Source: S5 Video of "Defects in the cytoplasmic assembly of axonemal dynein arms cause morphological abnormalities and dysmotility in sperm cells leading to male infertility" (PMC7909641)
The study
The authors examine men carrying mutations in genes for dynein axonemal assembly factors, which help build the outer and inner dynein arms in the cytoplasm. They compare sperm flagella and respiratory cilia from the same individuals by high-speed video, immunofluorescence and electron microscopy.

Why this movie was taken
It is part of the high-speed video set of respiratory cells, which includes a healthy control and several mutant individuals. The ciliated cells come from a nasal brush biopsy of OP-3399, who carries a homozygous DNAAF4 variant (c.31C>T, p.Gln11*). It is a single greyscale transmitted-light view, with no fluorescent markers. Methods give an inverted microscope, 40x or 63x magnification (which one was used here is not stated) and 25°C. The file has 136 frames; frame rate, playback speed and scale are not given, and no clock or scale bar is visible in the frames supplied.

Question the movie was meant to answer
What is the motility of the respiratory cilia in this individual, in terms of beating and beat pattern?

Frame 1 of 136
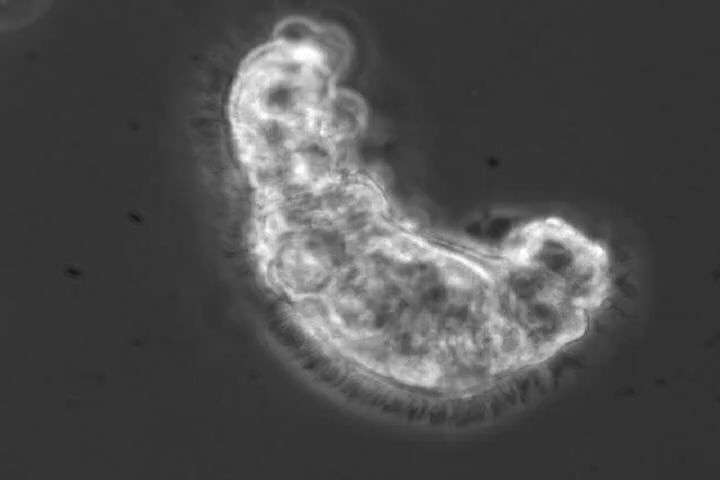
A strip of nasal epithelium has come off in the brush and curled, so its apical, ciliated surface faces outward along the convex edge. The inner side is largely bare, and rounded blebs at one end probably mark cells damaged by the brushing. Each multiciliated cell carries many motile cilia. In healthy airway, outer and inner dynein arms on the axonemal doublets use ATP to slide neighbouring microtubules; outer arms mainly set beat frequency and power, inner arms shape the bend, and coordinated strokes move mucus.

These arms are preassembled in the cytoplasm before delivery to the cilium. DNAAF4 is known from other work to help chaperones, including HSP90, fold and assemble dynein heavy chains. A stop at codon 11 should leave little or no functional protein, so the movie asks whether these cilia can still beat.

The cells have clearly built cilia: a dense fringe lines the convex edge and shorter tufts project at the far end. This fits ciliary growth depending on intraflagellar transport, not on dynein arms. Many shafts stand roughly upright and can be told apart, some gathered in tufts, with no obvious shared bend. That is compatible with stillness, but one frame with a short exposure could also freeze a beat, so motility remains open.

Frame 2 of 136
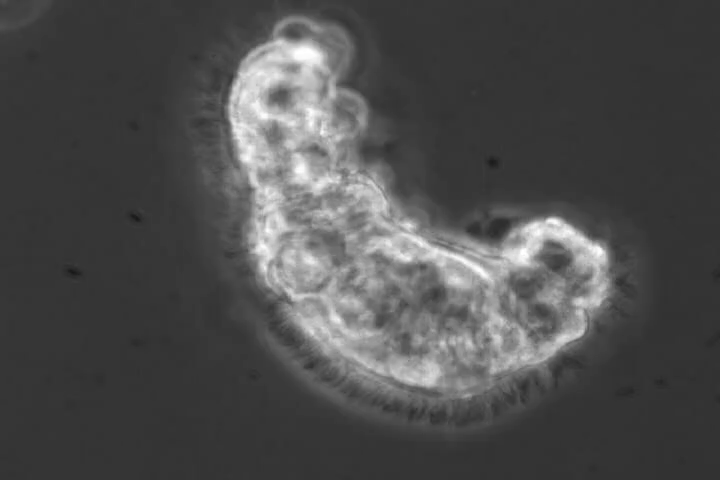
The cilia hold their positions over this one frame step. Along the convex edge the same shafts and tufts keep the same lean and spacing, and the tufts at the far end are also unchanged. The cell bodies and the blebs stay put too. The dark specks scattered beyond the fringe are probably fixed dirt in the light path rather than particles in the fluid, so they say nothing about whether flow is being driven past the tissue.

This leans toward stillness, as expected if the axonemes lack the dynein arms needed to slide their doublets. In a beating, unsynchronised fringe, some cilia would probably be caught in the fast effective stroke and shift even over a short step. But the frame interval is unknown: healthy nasal cilia near 25°C beat several times a second, and at a high frame rate one step covers only a small part of a cycle. Slow or weak beating is therefore not excluded.

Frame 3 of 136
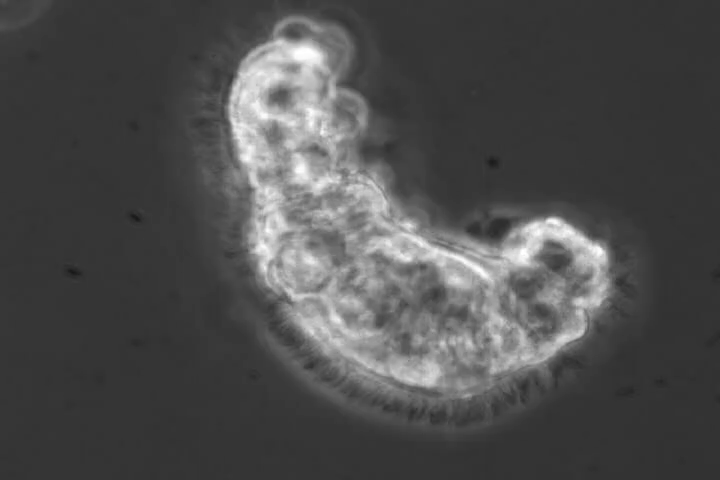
The cilia again make no visible stroke: the shafts and tufts along the convex edge and at the far end keep the same lean and spacing, so three consecutive frames now show the same posture. The cell bodies do not rock. A loose strip with an actively beating fringe often jiggles or swims from its own cilia's thrust, so this quiet fits axonemes generating little or no force, though the time covered is still unknown and probably short.

If the stillness lasts, missing dynein arms are the likely cause given the DNAAF4 stop, but the movie alone cannot prove it. Cells that have lost ATP after brushing would also stop, and the blebs show that some cells here are probably injured. Against that as the whole explanation, the fringe is also still where the cell borders look smooth and intact.

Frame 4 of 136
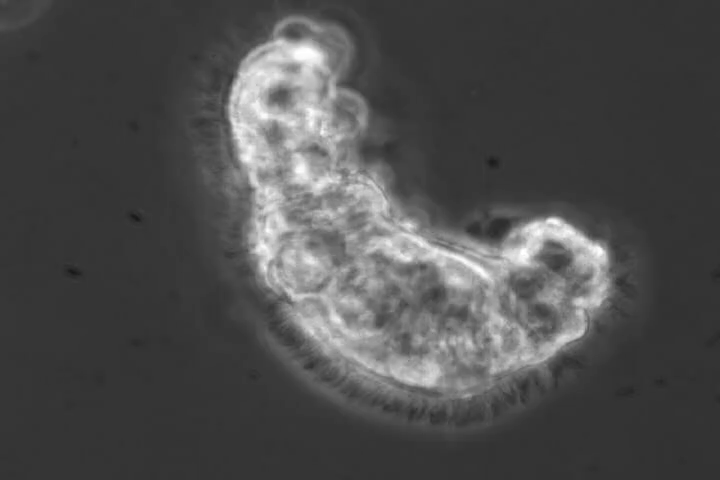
The cilia still make no stroke: from the dense fringe on the convex edge to the tufts at the far end, they hold the same posture for a fourth frame, and the cell bodies stay in place. Healthy airway cilia can rest briefly between strokes, but neighbouring cells beat slightly out of phase, so a pause shared by every cell along the strip is an unlikely explanation. The differing leans of the tufts also look more like passive shafts set at fixed angles than stages of a travelling wave, in which the lean would pass from cilium to cilium.

This adds a little weight to axonemes that cannot slide their doublets, probably for want of dynein arms. It does not separate that from energy loss, and four frames may still cover only a small fraction of one beat.

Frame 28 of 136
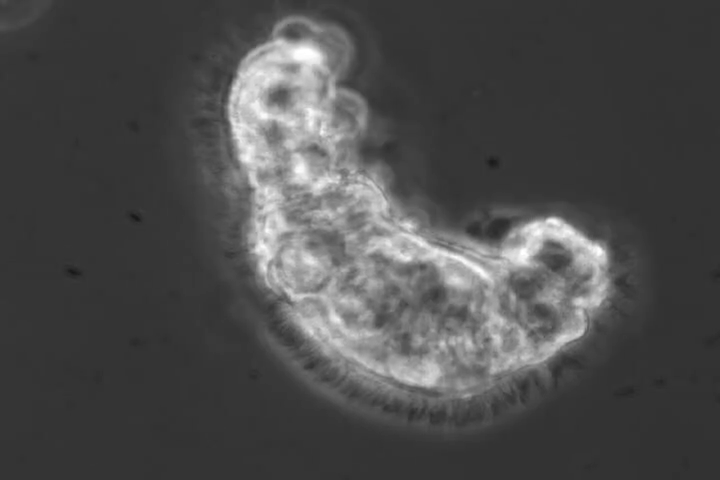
The cilia are still in the posture they held 24 frames ago: the same shafts and tufts keep their lean along the convex edge and at the far end, and none sweeps against its neighbours over the last few consecutive frames. A beating fringe is unlikely to produce this match by chance, since cells slightly out of phase would all have to return to the same point together. The case for immotility is now stronger than a brief pause could explain, and there is no visible stiff, low-amplitude twitching, which a few remaining dynein arms might allow.

From about frame 17 the strip trembles very slightly, by around a hundredth of a cilium's length. Fringe and cell bodies shift together, so the cilia are probably carried passively, by vibration, a slight jitter of the loose tissue or video encoding, and are not bending by themselves. Blebs have not visibly grown, so there is no sign of progressive injury, though ATP loss remains possible.

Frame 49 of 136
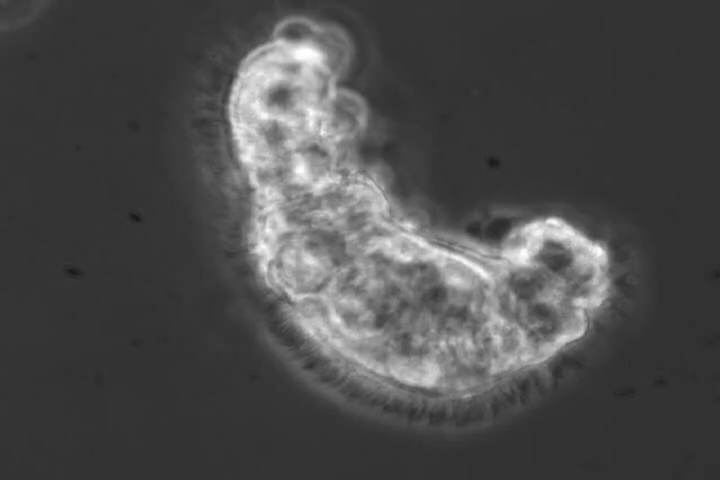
The cilia still do not beat. The dense fringe on the convex edge and the tufts at the far end keep the posture seen 21 frames earlier, and no shaft sweeps, twitches or passes a bend to its neighbour over the last four consecutive frames. This is a third sampled stretch with the same result, so there is no visible beat pattern to describe, as expected if the axonemes lack working dynein arms. The slight shared tremor of fringe and cell bodies has died away by about frame 40 without any cilium changing its lean. At this resolution, a very small flicker at single ciliary tips could still be missed.

The cell bodies and blebs keep their form, which gives no sign of worsening injury but does not show that the cells have ATP. One tiny speck in the fluid, well away from the fringe, was faint and blurred at frame 28 and is now compact and sharper, having moved by about its own width; it then stays put. It has probably drifted into focus, but a single speck is no evidence of cilia-driven flow.

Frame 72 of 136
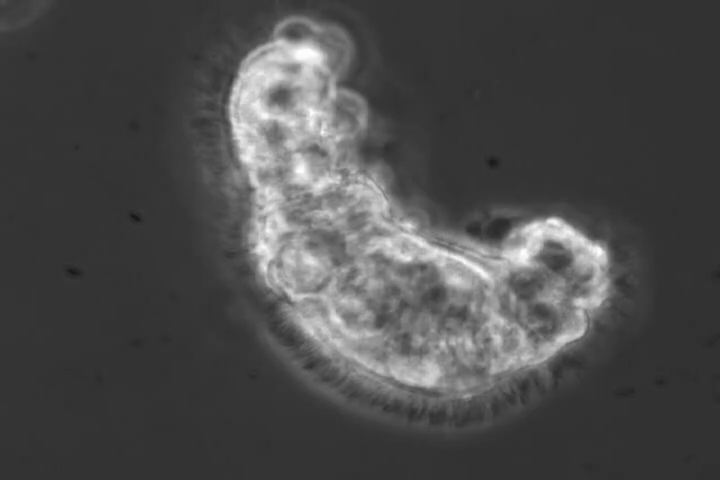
The cilia remain immotile past the midpoint of the recording. The fringe on the convex edge and the tufts at the far end keep the lean and spacing they had 23 frames earlier, and no stroke, twitch or travelling bend appears over the last few consecutive frames. This fourth matching stretch makes intermittent beating less likely, and fits axonemes whose doublets cannot slide because DNAAF4 loss has probably left them without working dynein arms.

The cell interiors are just as still: granules and vacuole-like spaces keep their places, and the blebs hold their size. Granules in live cells often jiggle or move along microtubules, so this stillness may mean that the recording covers only a short time, or that the cells are low on energy. The movie cannot tell these apart, so it shows the immotility itself more firmly than its cause.

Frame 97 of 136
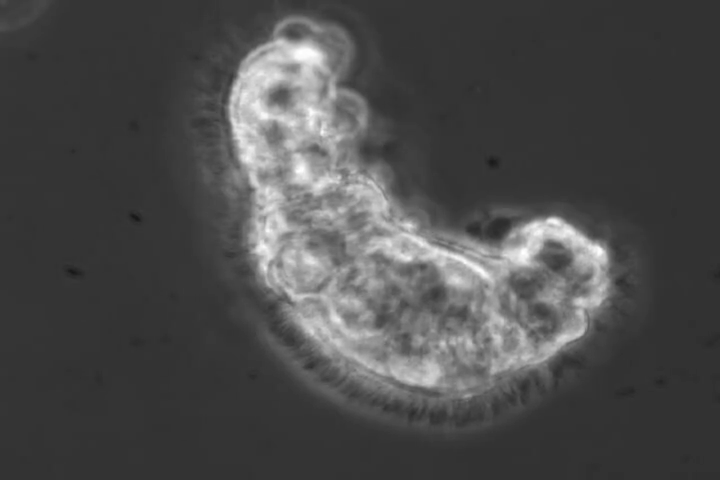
The cilia remain immotile in a fifth sampled stretch. The fringe on the convex edge and the tufts at the far end keep the posture seen 25 frames earlier, with no stroke or twitch, which still fits axonemes whose doublets cannot slide. Granules, vacuole-like spaces and blebs are unchanged as well, so injury is not visibly progressing, but ATP loss is still not excluded.

One tiny free speck in the fluid, well off the ciliated side, has shifted by about its own width, and a second beyond the bare inner side has moved a little in a different direction. They are probably in Brownian motion or slow drift, and they show no shared stream. Working cilia would be expected to carry free specks much farther if they lay within their flow, but their distance from the fringe makes this only weak evidence against pumping.

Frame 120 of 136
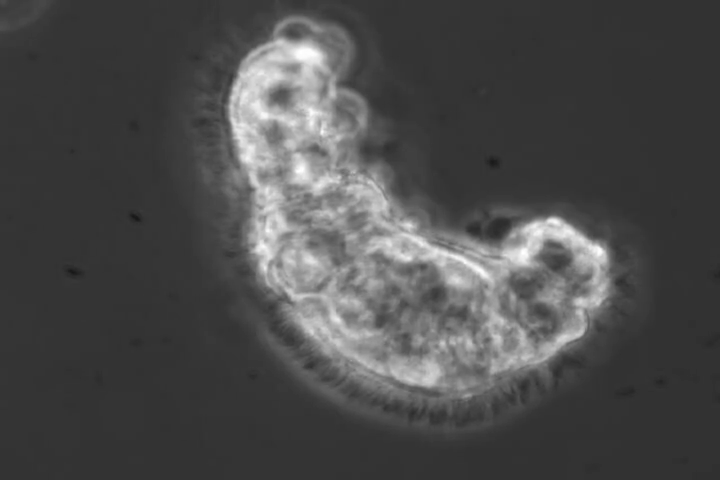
The cilia remain immotile in a sixth sampled stretch: the fringe along the convex edge and the tufts at the far end keep the posture they had 23 frames earlier, with no stroke, twitch or travelling bend. Nearly the whole recording has now been sampled without a beat. In other patients, outer arm loss is linked to cilia that are virtually immotile or flicker stiffly (PMC3562218). In two people with other DNAAF4 variants, both arm types were missing; one had fully static cilia and the other mostly static cilia with a little residual beating (PMC9315306). The immotility here therefore fits a DNAAF4 defect that impairs assembly of both arm types, but stillness does not by itself tell that from outer arm loss, and the movie cannot show the arms; immunofluorescence and electron microscopy must test that.

The evidence is strongest where single shafts are sharp along the lower convex edge. The cilia nearer the blebbed end are out of focus, so a small twitch there could be missed. The cell interiors and blebs are also unchanged, so energy loss after brushing remains unexcluded.

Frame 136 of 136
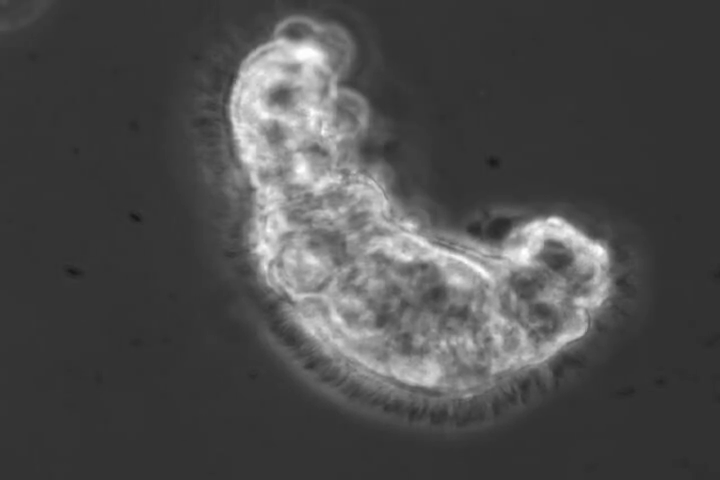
The cilia end the recording as they began: the fringe and far-end tufts keep their posture, with no stroke, twitch or travelling bend in the last consecutive frames. The movie's answer is that these cilia are immotile as far as it can resolve, so there is no beat pattern to describe. Near-complete loss of DNAAF4, probably leaving axonemes without both dynein arm types, is the simplest explanation, though energy loss after brushing is not excluded.

The whole strip has crept sideways since frame 120, by only two or three hundredths of a cilium's length. Fringe and cell bodies shift together and the cilia keep their lean, so this is passive drift of the tissue or stage, not a stroke. One tiny free speck outside the ciliated edge near the blebbed end has shifted by rather more than half its own width, probably by Brownian motion or slow drift. How much real time this covers is unknown, since there is no frame rate.

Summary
These nasal cells carry cilia that do not beat. Normally, dynein arms preassembled in the cytoplasm with help from DNAAF4 slide the axonemal doublets using ATP, and the resulting strokes move mucus. Here DNAAF4 is probably almost absent, yet a dense fringe has grown, consistent with ciliary growth not needing these arms.

From frame 1 to frame 136 (no clock is available), shafts and tufts keep the same lean and spacing, with no stroke or travelling bend. Following every frame along the lower fringe, the far-end tufts and the edge near the blebbed end shows level bands with no beat, so beating is unlikely to have been missed between sampled frames. The only movement of the tissue is passive: a very slight tremor around frames 17 to 40, a brief one near frame 67, and a sideways creep of a few hundredths of a cilium's length after about frame 117, each shared by fringe and cell bodies. This probably also explains the irregular flicker of one band in the kymograph. Blebs and granules barely change. A few free specks wander by about their own width in different directions, which looks more like random motion than steady flow; the larger dark specks are fixed dirt in the light path.

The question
The cilia are immotile as far as this movie resolves, so there is no beat pattern. The answer on motility is clear. In the control movie of the same set, cilia change posture from frame to frame, the cell rocks, and both show a rhythm of roughly fifteen cycles in 134 frames; nothing like this appears here. A coordinated sway of the lower fringe by only a few hundredths of a cilium's length at a similar rhythm would have shown. Single-tip twitches, and small motion in the poorly focused cilia near the blebbed end, are not excluded. If the two clips share a frame rate, which is not stated, this one spans many healthy beats. The movie answers the cause only partly: immotility fits loss of both dynein arm types, as found in other DNAAF4 patients (PMC9315306), but the arms cannot be seen and ATP loss is not excluded.

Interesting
First, cilia gather in tufts with differing leans, especially at the far end. Without flow, their basal bodies may never have fully aligned, though brushing or sticky mucus could also clump them. I am moderately sure of the pattern and unsure of the cause. Basal-foot directions in electron micrographs, and cells regrown in culture, would test it.

Second, the cilia look dense and roughly even in length along the sharp lower edge, so DNAAF4 loss may spare ciliary growth. In the alga Chlamydomonas, by contrast, losing both arm types through the same gene shortens cilia (PMC11020789). I am fairly sure they are abundant, but without a scale I cannot call their length normal. Acetylated-tubulin staining could compare length and number with healthy cells.

Third, granules are almost motionless although specks in the fluid move. This could mean stiff, crowded cytoplasm, low ATP, a short recording, or video compression hiding small movements; my confidence is low. Viability dyes and mitochondrial potential would test cell health, and adding ATP to demembranated cilia would separate energy loss from a motor defect.

